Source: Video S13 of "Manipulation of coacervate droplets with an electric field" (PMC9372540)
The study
The authors mix two oppositely charged polymers in water so that they separate into polymer-rich droplets (complex coacervates), transfer the polymer-rich phase to deionized water, and study the droplets with and without applied electric fields. There are no cells. The main system is PDDA (a polycation) with ATP; the legend of this video does not name the polymers, so PDDA-ATP is likely but not confirmed.

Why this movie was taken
It looks at the interior of droplets in deionized water. Fluorescent tracer particles were incorporated into the droplets and appear as bright spots in a single greyscale view; large round outlines are droplets. The applied field is alternating, 14.3 V/cm at 100 mHz (10 s period), so its direction reverses every 5 s. A printed label gives the field state; it reads "Field OFF" in the first and last frames. Scale bar 20 µm (printed "20 ?m"). There are 250 frames; the frame interval, field axis and microscope type are not stated for this video, and no clock is printed.

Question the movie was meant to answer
How do the droplets and the tracer particles inside them behave with the field off and on, and as the field changes direction?

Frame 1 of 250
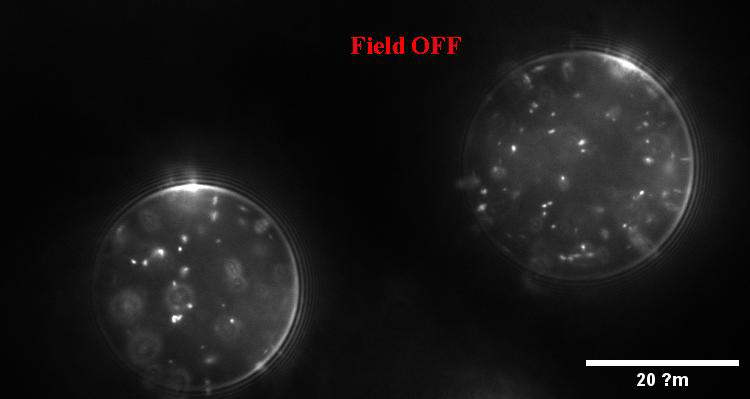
Each droplet is a complex coacervate: a polymer-rich liquid held together by pairing between oppositely charged chains (probably PDDA and ATP) and by the entropy gained when their small counterions are released. In other work, moving such droplets into deionized water drew small ions out and probably left a tighter, more crosslinked surface layer, which would explain their resistance to merging.

Two droplets, about 27 and 30 µm across, sit roughly 24 µm apart with the field off. Their round outlines indicate that interfacial tension sets their shape, with no visible distortion. The tracers are almost entirely confined to the droplets and scattered through them, some sharp and others blurred into rings because they lie at other depths. The coacervate therefore retains them, with no obvious single gathering point. The brighter arcs at the rims could be tracer or dye at the interface, or simply refraction there.

The alternating field will push on charge in the polymers, ions and interface. If a droplet carries net charge, it should move back and forth as a whole; if interfacial stresses drive flow, tracers should circulate inside it. Tracers may also carry their own charge. One frame cannot show whether they are still now, so field-off motion is the baseline to establish first.

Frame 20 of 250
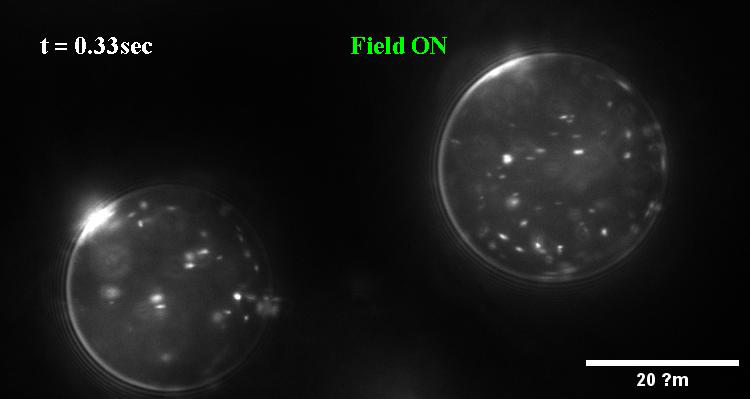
With the field off, the tracers hold their places over about a second, so the coacervate is too viscous or gel-like for visible drift or Brownian wandering, and it has no flow of its own. Once the field switches on, both droplets move the same way. They cover about 3.4 µm by 0.33 s, roughly 10 µm/s, while staying round and the same size. The simplest reading is electrophoresis of droplets with the same sign of net charge, although field-driven flow of the surrounding water could add to it.

Their interiors are also set in motion. Core tracers stream toward the rear at roughly 20-40 µm/s, some drawn into streaks, while rim material on both flanks runs along the interface toward the leading side. The brightest patch of each droplet sweeps about 45°, faster than the droplet travels. Both flanks moving forward while the core moves back is circulation, not rotation of a rigid droplet. Electrical shear at the charged surface probably drags the polymer liquid round. The moving patches make fixed refraction an unlikely explanation for the brightest arcs; they are probably tracer-rich material at the interface.

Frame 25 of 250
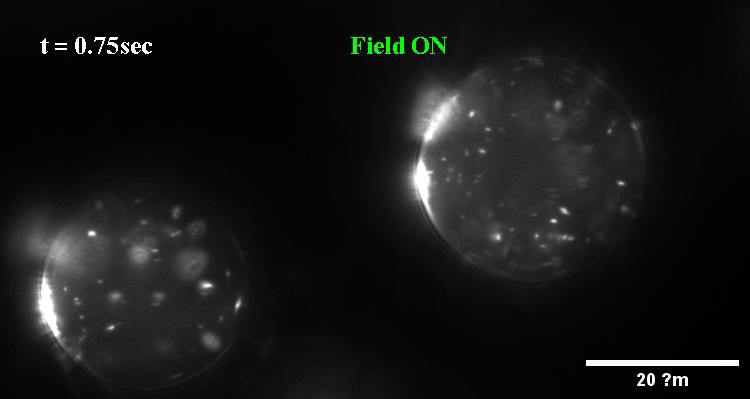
Each droplet is now churning as well as drifting. Both keep moving in the same direction but slow from about 9 to 5 µm/s, still round, while sharply focused tracers in mid-droplet stream the opposite way at roughly 35 µm/s. The same bright tracer pair in the smaller droplet can be followed toward the rear over successive frames. With rim material moving toward the front, this fits a recirculating flow: the interface runs forward and the core returns rearward. The field probably pulls on charge at the interface, and viscous coupling drags the polymer liquid along. The core keeps its speed while the drift falls, so the two need not share one control.

Bright material now forms an arc at the leading pole of both droplets, and small tracers appear just inside it. Surface flow converging there would gather interface-bound tracers while others turn inward; the tracers' own charge could also help, and part of the brightening may be focus. A liquid interior is needed for such flow, so the field-off stillness reflects high viscosity rather than a permanent gel.

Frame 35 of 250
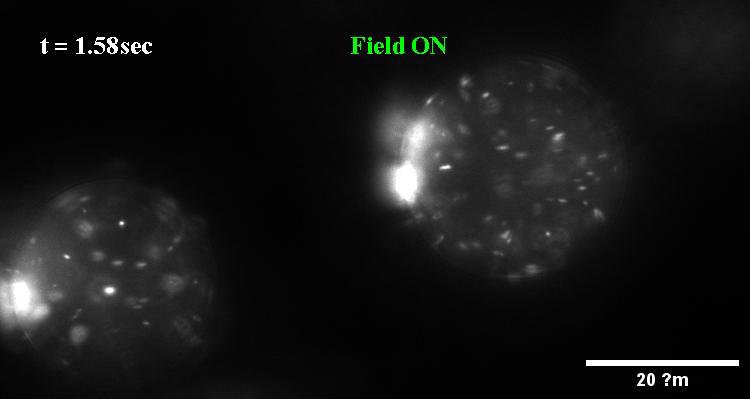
Material in both droplets is now completing full circuits. In the smaller one, a tracer pair rides forward just inside the upper interface, turns inward short of the leading pole and heads rearward. Another bright tracer leaves the cap region and crosses the core at up to about 30 µm/s, faster as it moves away from the pole. That is what a stagnation point should produce, with surface flows converging and turning inward, and it strongly supports recirculation.

The cap at the leading pole has drawn in from a thin arc to a compact mass, while small tracers stream inward beside it. Some material is therefore held there while the rest keeps circulating, probably because it sticks to the interface or is pushed by its own charge. Glare hides its true thickness.

Droplet drift has slowed to roughly 3-5 µm/s in the same direction. Since there is no reversal, electrode polarization weakening the field or the drive waveform are possible causes; core flow has not slowed as clearly.

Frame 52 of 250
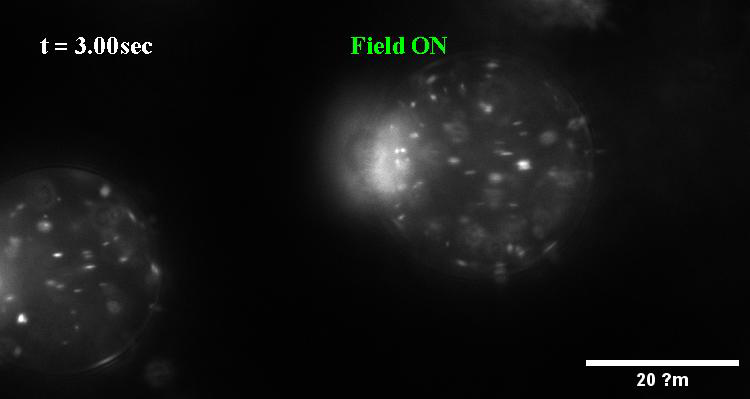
The field is still driving vigorous circulation in both droplets three seconds in, although their drift remains slow. In the larger droplet, what appears to be one bright tracer leaves the leading-pole region and crosses the core rearward at about 40 µm/s, while the droplet advances at only about 3 µm/s; the smaller one makes about 5. A weakening field should slow both motions, so electrode polarization, suggested earlier, now looks less likely. Drag near a wall or a counterflow of water is a better guess. A blurred body entering the view, perhaps a third droplet, travels the same way at roughly 13 µm/s, so mobility varies, probably with size or height.

The larger droplet's compact cap has become a broad, dimmer glow, while individual tracers near it stay sharp. The mass has probably moved along the curved interface out of focus, though dispersal or expulsion is possible. Direction has not reversed, consistent with a single 5 s half-cycle.

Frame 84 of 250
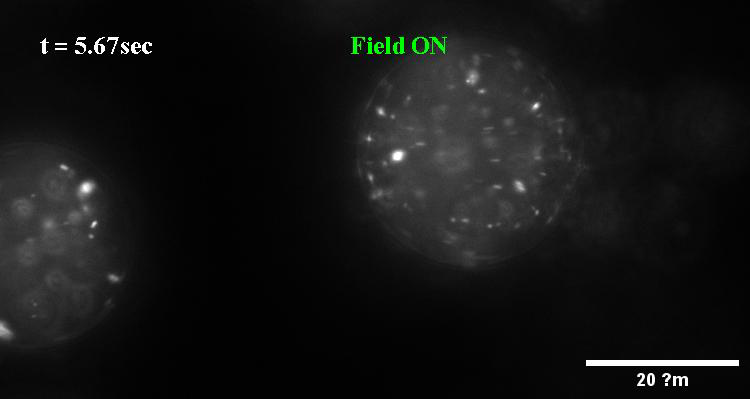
Both droplets reverse direction at 5.0 s, within about a frame (0.08 s) of the expected field reversal, and their internal circulation reverses with them. They remain round and separate. The probable same bright tracer in the larger droplet first crosses the core toward the old rear, then returns at about 40 µm/s while the droplet travels the other way. The core thus still opposes the drift, as expected if field-driven stress at a charged interface sets the flow and the viscous interior responds within about a tenth of a second.

Drift, about 4.5-5.5 µm/s before reversal, jumps to roughly 13-16 µm/s for the first 0.2 s and then settles near 8-9. A water counterflow left from the first half-cycle would briefly push along the new drift, so it fits this kick well. Electrode polarization or gradual ion screening, doubted earlier, could also reset here; wall drag alone does not explain it.

The polar glow spreads before reversal and has left the old pole by 5.67 s. Because the larger droplet's total fluorescence falls by only about a tenth, most of the material has probably moved along the surface and out of focus rather than been lost. Smaller tracer-bearing droplets also reverse; before that, they moved faster than the large one.

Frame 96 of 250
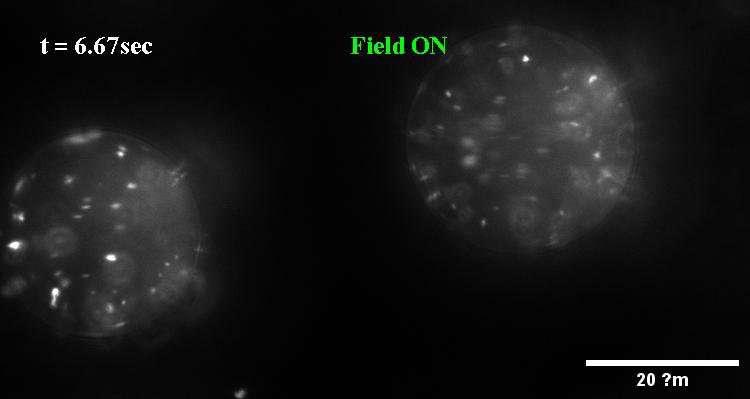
Both droplets are still under steady drive after the reversal, and the recirculation now runs as a mirror image of the first half-cycle. The larger averages about 6.5 µm/s and the smaller about 9, narrowing their gap by roughly 2 µm, so mobility differs even between similar-sized droplets. Both stay round, so interfacial tension still outweighs the driving stress.

In the smaller droplet, what appears to be one bright cluster rides forward along the rim at about 30-35 µm/s, turns inward before the leading pole and heads back. Core tracers stream rearward at about 30 µm/s there and nearly 40 in the larger droplet, so surface and core form one closed loop.

A diffuse glow with small tracers is building inside the new leading side of both. Because this gathering switches ends with the field, it follows flow or charge rather than a fixed structure. Convergent surface flow is the simpler explanation, but tracer electrophoresis would reverse too and remains possible. Defocus may exaggerate the haze.

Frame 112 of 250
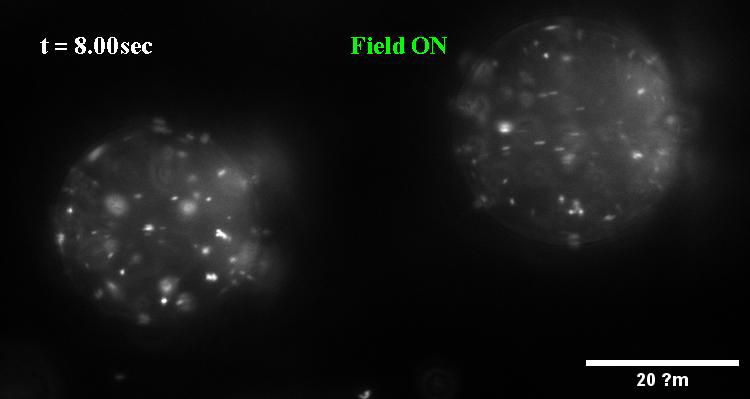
Both droplets keep recirculating three seconds into the reversed half-cycle, but they are losing speed as they did in the first. The larger falls from about 5 to 4 µm/s within this interval, and the smaller also slows slightly. Repetition in both directions argues against a local obstacle and points to something that resets at each reversal, such as electrode polarization, ion screening or a developing water counterflow.

In the smaller droplet, a bright cluster seems to run forward along the rim at about 35 µm/s, turn inward before the leading pole, return rearward at about 25 µm/s, then swing back out to the rim. If it is one cluster, a circuit takes roughly 1.3-1.5 s, so material can turn over several times per half-cycle. In the larger, a tracer apparently leaves the leading pole and accelerates into the core, as expected near a stagnation point.

Small streaks near the smaller droplet's leading rim instead travel with the droplet, probably as tracers held at the interface. Haze beside them spreads past the outline, so defocus likely contributes.

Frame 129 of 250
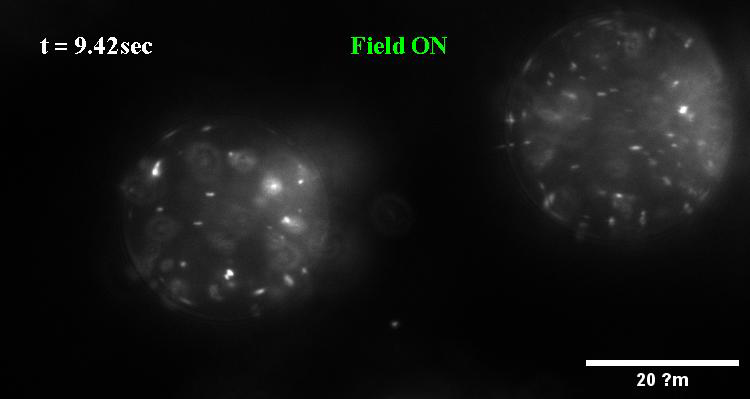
Recirculation continues through the late half-cycle, but the slowing I stressed earlier has not continued. The larger droplet averages about 5 µm/s, possibly recovering slightly, and the smaller about 6.5, so a steadily decaying field no longer explains the drift well. They remain round and separate as their gap narrows further.

In the smaller droplet, a pair of bright clusters crosses the core rearward at roughly 15-25 µm/s, and one probably turns outward near the rear. Their blurring, with one apparently sharpening again, shows that they also change depth, so the circulation is three-dimensional. Broad glow persists on the leading sides, consistent with continued gathering there.

Free particles in the water travel the same way as the droplets: one just ahead at about 7 µm/s while passing through focus, another at about 25 µm/s on a curving path. At their heights, any opposing water flow does not dominate. Shared charge sign or height-dependent bulk flow could explain this. No reversal has occurred by 9.42 s, as expected.

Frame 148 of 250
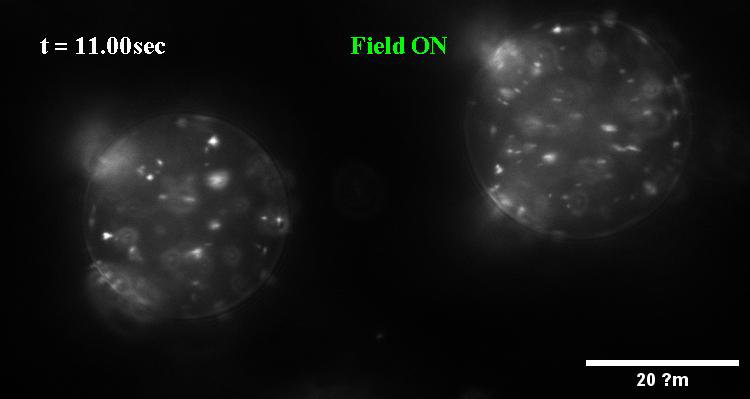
The second field reversal, at 10.0 s within a frame or so, turns both droplets back after a 5 s half-cycle. As after the first, they jump to about 13-16 µm/s for 0.2 s, then drift at about 7 µm/s (larger) and 8-9 µm/s (smaller), so the kick belongs to the switch rather than to one direction. A free particle in the water reverses too.

The interface now shows what happens to the gathered material. In both droplets, the glow at the old leading end splits into two opposite patches, which pass the sides by about 10.6-10.7 s and approach the new leading pole by 11 s. These are probably the focused edges of a ring sliding over the surface. In the smaller droplet, it travels at about 45 µm/s near the sides and slows to roughly 15 µm/s near the pole, as surface flow approaching a stagnation point should.

This tracer-rich material therefore appears interface-bound and swept from pole to pole each half-cycle, perhaps assisted by its own charge. The total fluorescence of each droplet barely changes as the glow moves, so it relocates rather than disperses, although its haze outside the outline is still out-of-focus light.

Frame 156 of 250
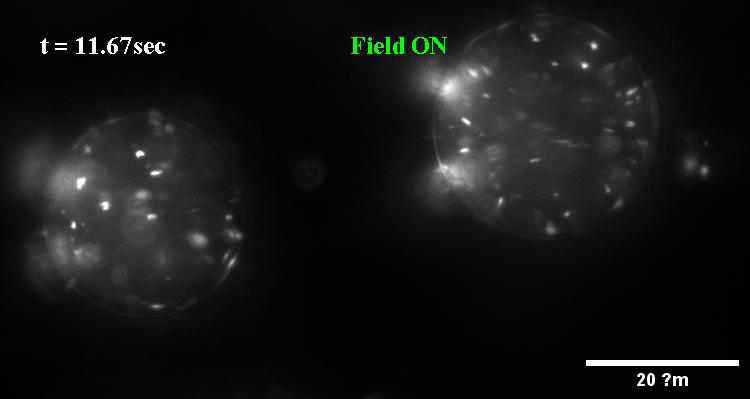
The tracer-rich ring on each droplet is closing around the leading pole, so surface flow is still gathering material as the field drives the same half-cycle. In the larger droplet, the ring's two bright edges draw together from about 19 to 12 µm apart and become more compact. Each moves inward at roughly 9 µm/s at first, then about 4, extending the slowdown expected near a stagnation point. The pole itself is not yet covered, which suggests that the earlier compact cap formed by such a ring closing. Crowding of trapped tracers could also slow it.

By 11.58 s, sharp tracers appear just inside the pole between the edges, probably where surface fluid turns into the core, while the ring material stays at the interface.

The smaller droplet leads at about 8 µm/s against 6, so their gap widens by about 1 µm, as its higher mobility predicts after reversal. Particles coming into focus behind the larger droplet travel the same way; no detachment from it is visible.

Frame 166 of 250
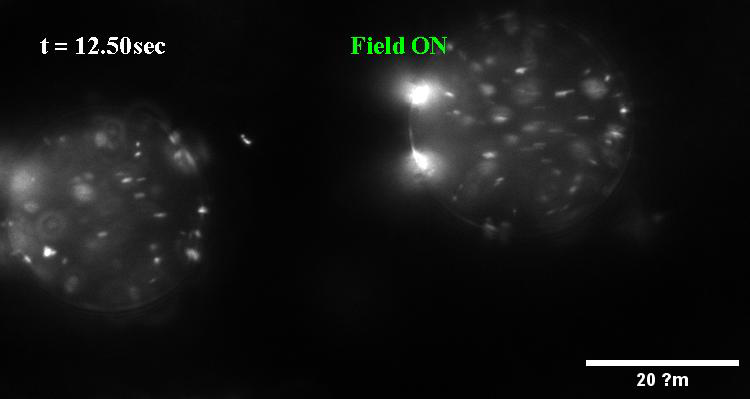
The field still drives both droplets mid-half-cycle, but their drift slows again, from about 5 to 3 µm/s in the larger and 7 to 5 in the smaller. This slowing now recurs after each field switch, so some process probably resets with it.

The larger droplet's tracer-rich ring has nearly stopped closing. Its edges move from about 11-12 to 9 µm apart, mostly by 12.25 s, while the masses brighten and compact. The pole remains largely clear. Crowding or mutual repulsion may oppose convergent surface flow there.

Meanwhile the core keeps streaming undiminished, at about 40 µm/s on average in the larger droplet: what appears to be one tracer leaves the leading region at about 18 µm/s, reaches 45 past mid-droplet, then slows to 30 toward the rear, as expected between two stagnation points.

Particles in the water behind each droplet approach its rear while veering away from its axis. The forward-running interface probably draws water in there and spreads it sideways, although particle charge could contribute.

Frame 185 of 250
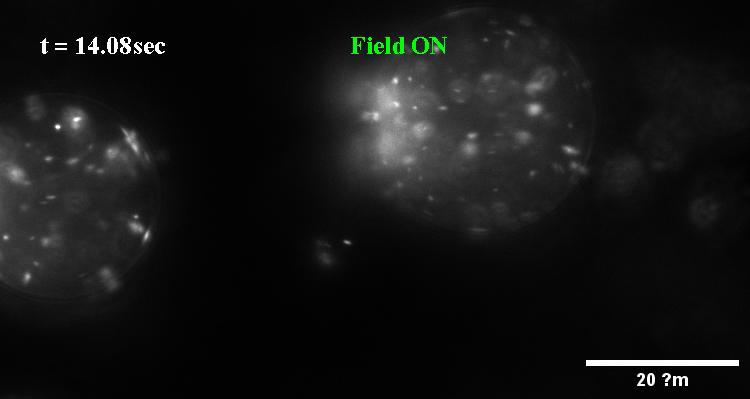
The same half-cycle is still gathering interfacial material at the leading poles. In the larger droplet the ring I described as nearly stalled keeps closing: its bright edges draw from about 9 µm apart to 7 by 13.25 s and 5 by 13.83 s, then blend into one glow. Crowding may slow closure, but it does not hold the pole open.

From 13.58 s a sharp cluster sits at the pole itself and advances with the droplet at about 3.5 µm/s instead of streaming into the core. That is where surface flow should stagnate, so it is probably interface-bound. The main mass meanwhile dims and spreads while small tracers beside it stay sharp, as in the first half-cycle. It has probably slid along the curved surface out of focus, though some dispersal cannot be excluded.

Core tracers still streak along the drift axis. Drift rises from about 3 to nearly 4 µm/s in the larger droplet and holds near 4 in the smaller, so their gap widens by only another micrometre or so. No reversal has occurred, as expected before 15 s.

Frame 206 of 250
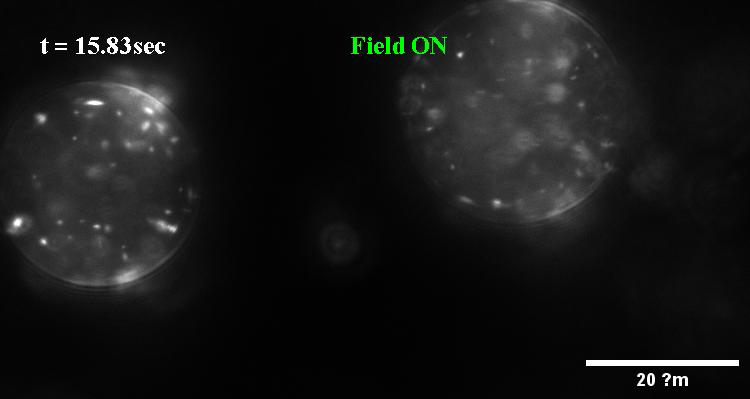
The third reversal, at 15.0 s within a frame or so, is another full reset: both droplets turn back, jump to about 15-18 µm/s for the first 0.2 s, then drift at about 8 µm/s in the larger and 10-11 in the smaller, against about 4 before. The repeated kick strengthens the case for a process that builds up and resets each half-cycle. A water counterflow is the best fit, because the old counterflow would push along the new drift until it turns; electrode polarization or ion screening could add.

The tracer-rich interfacial cap is swept off its pole again. In the larger droplet its glow splits into two patches by 15.25 s, and they pass the sides and approach the new leading pole by 15.83 s. They cover the sides at roughly 40-60 µm/s, well above drift; the smaller droplet's patches follow similarly. Because the dimmed glow returns as a ring, the dispersal I left open is unlikely for most of the material.

Core tracers remain streaked along the drift axis. A small tracer-bearing droplet between the two large ones also reverses, then moves at about 16-20 µm/s while defocusing, so it probably shares their charge sign or rides a local water flow.

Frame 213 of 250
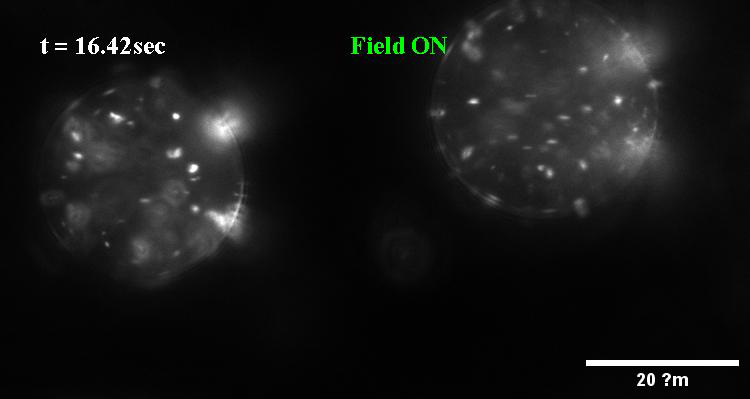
The renewed half-cycle again gathers tracer-rich material at the leading poles. In the smaller droplet, the ring's two bright edges draw from about 24 to 12 µm apart, each closing inward at roughly 16 µm/s at first and 7-8 later, as expected of surface flow nearing a stagnation point. The larger droplet's ring closes to a similar width. Both poles remain mostly clear, repeating the stage seen after the second reversal.

In the smaller droplet, what appears to be one bright cluster gains on the droplet, turns inward well short of the pole and then falls back. It moves slowly relative to the droplet, so it probably circles near the loop's centre, away from the fast surface and core. Other tracers sit just inside the pole while ring material stays at the rim; a pointed inward extension of one mass may be fluid pulling on it.

Drift is still fast, about 10 µm/s against 7, so the trailing smaller droplet narrows the gap by about 1.5 µm.

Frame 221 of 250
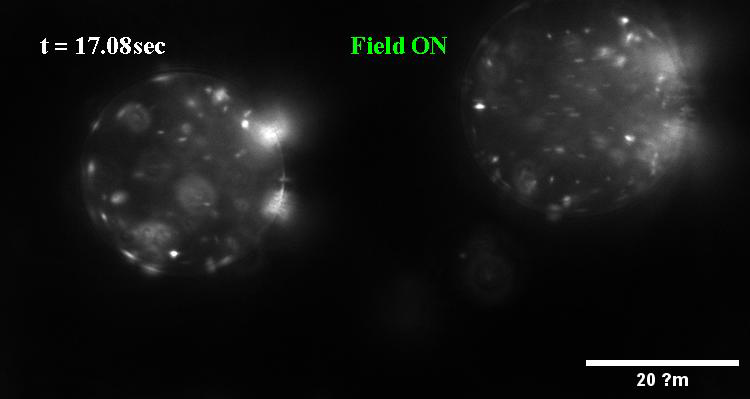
The field is still driving the loop, but the final approach of interfacial material to each leading pole is now slow. In the smaller droplet the ring's two bright edges draw from about 12 to 10.5 µm apart by 16.67 s, then only to about 9 by 17.08 s. The larger droplet's ring narrows similarly and becomes more diffuse. Surface flow weakens toward a stagnation point, and crowding could add resistance.

Material inside does not stall with it. In the smaller droplet, what appears to be one bright cluster nears the lower ring edge, turns inward just behind it, then blurs as it heads rearward at about 20 µm/s, another sign that circuits cross depths. A core cluster streams back at about 27 µm/s.

Drift is easing again, to about 8 µm/s against 6, so the gap narrows by another micrometre or so. The small tracer-bearing droplet between them gains on the larger one at roughly 16-18 µm/s while veering away from its axis near its rear, as particles did after the second reversal.

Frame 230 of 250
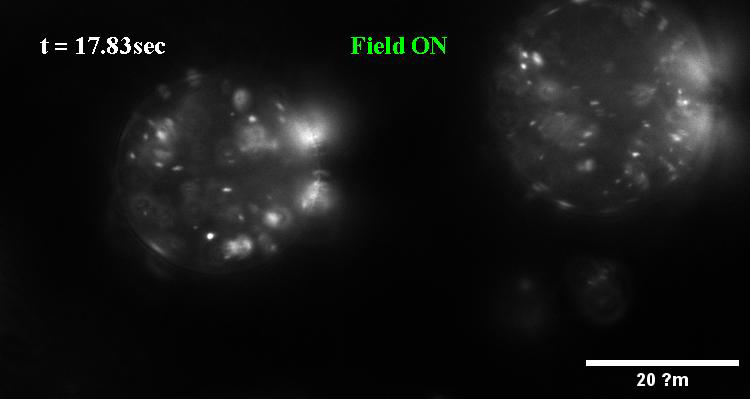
Recirculation remains vigorous in both droplets, while drift eases to about 6 µm/s in the smaller and 4-5 in the larger. In the smaller one, what appears to be one blurred cluster runs rearward through the core at about 25 µm/s, slows, sharpens into a pair near the rear, then probably turns out to the rim, so it changes depth as it circulates. Another mass swings outward and forward at up to about 27 µm/s before slowing and turning inward.

One sharp tracer, roughly 0.7-0.8 radius from the drift axis, edges ahead of the droplet, turns inward and falls back. Its tight path marks the quiet centre of the loop, close to where theory places it for a simple recirculating drop.

The ring closes only slightly, from about 9.5 to 8.5 µm, while clusters turn inward beside it without joining.

Two smaller bodies, at least one bearing tracer, pass at about 20 µm/s, if anything speeding up. Field weakening alone therefore explains the large droplets' slowing poorly; height-dependent water flow probably contributes.

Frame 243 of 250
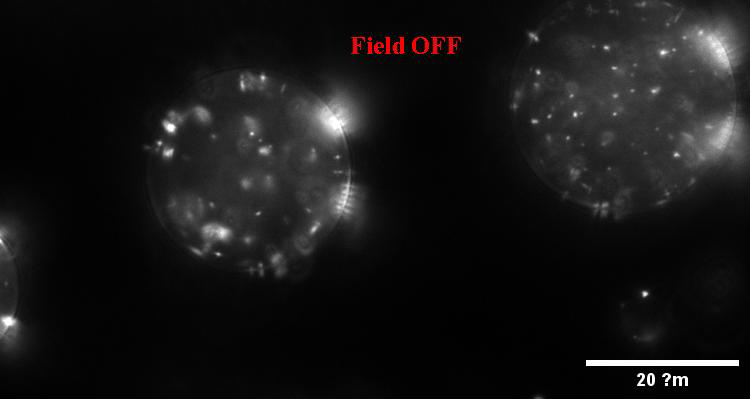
Switching off the field removes the driving force, and fast drift and circulation stop within about 0.1 s. Until 18.42-18.50 s the smaller droplet still drifts at about 6 µm/s, with its core streaming rearward. By 18.58 s both droplets have stopped advancing and the core tracers are compact rather than streaked, although the label reads ON until slightly later. A tracer-bearing droplet just entering behind and a small one that had moved at over 20 µm/s halt too. Circulation therefore depends on continuous electrical stress.

The droplets then recoil rather than coast: the smaller slips back about 0.5 µm and the larger 0.8 within 0.25 s, probably carried by a water counterflow that briefly outlives the field. The small outside droplet does not slip back then, so this is not a shift of the whole view, and counterflow may vary with height.

A slow reverse circulation has also begun. From about 18.7 s core tracers move toward the last leading pole at 6-10 µm/s, and the ring's bright edges part, from roughly 7 to 10-11 µm in the smaller droplet. Both outlines sharpen at the same time, so focus or settling may exaggerate this, but the core motion indicates real backflow. The tracer-rich caps still lie near the last leading poles, which supports interfacial trapping.

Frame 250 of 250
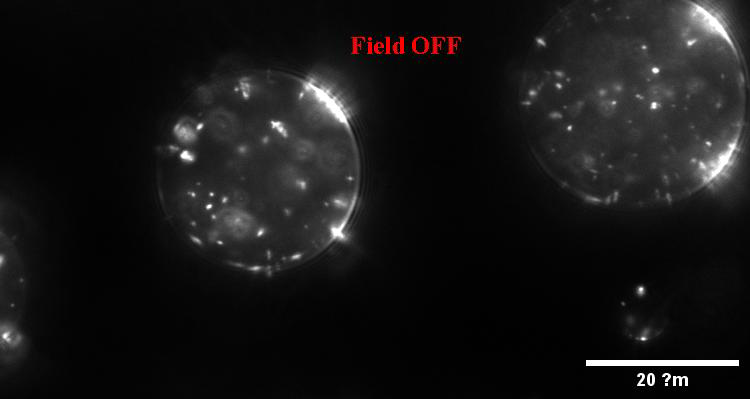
Switching the field off has not left the droplets at rest: both keep circulating slowly the opposite way. In the smaller one, several core clusters move toward the last leading pole, slowing from about 10 to 5-6 µm/s, while the larger holds near 8, and rim clumps slip rearward. The tracer-rich ring reopens, its edges separating from about 10 to 18 µm in the smaller droplet and 12 to 19 in the larger. Core and rim moving in opposite senses shows that this spreading is real flow, although focus is still changing.

Both droplets creep on in their former direction at about 2 µm/s, while a small droplet nearby barely moves or slips back. A Marangoni flow could explain this: if gathered material lowers interfacial tension at the pole, the surface flows away and propels the droplet pole-first. Elastic recovery of a compressed surface layer is another guess; in other work, deionized water is proposed to leave an elastic crosslinked layer on such droplets (PMC11338219). Discharging electrodes could produce a weak reverse field, but would not simply explain the continued forward drift. The movie ends before stillness returns.

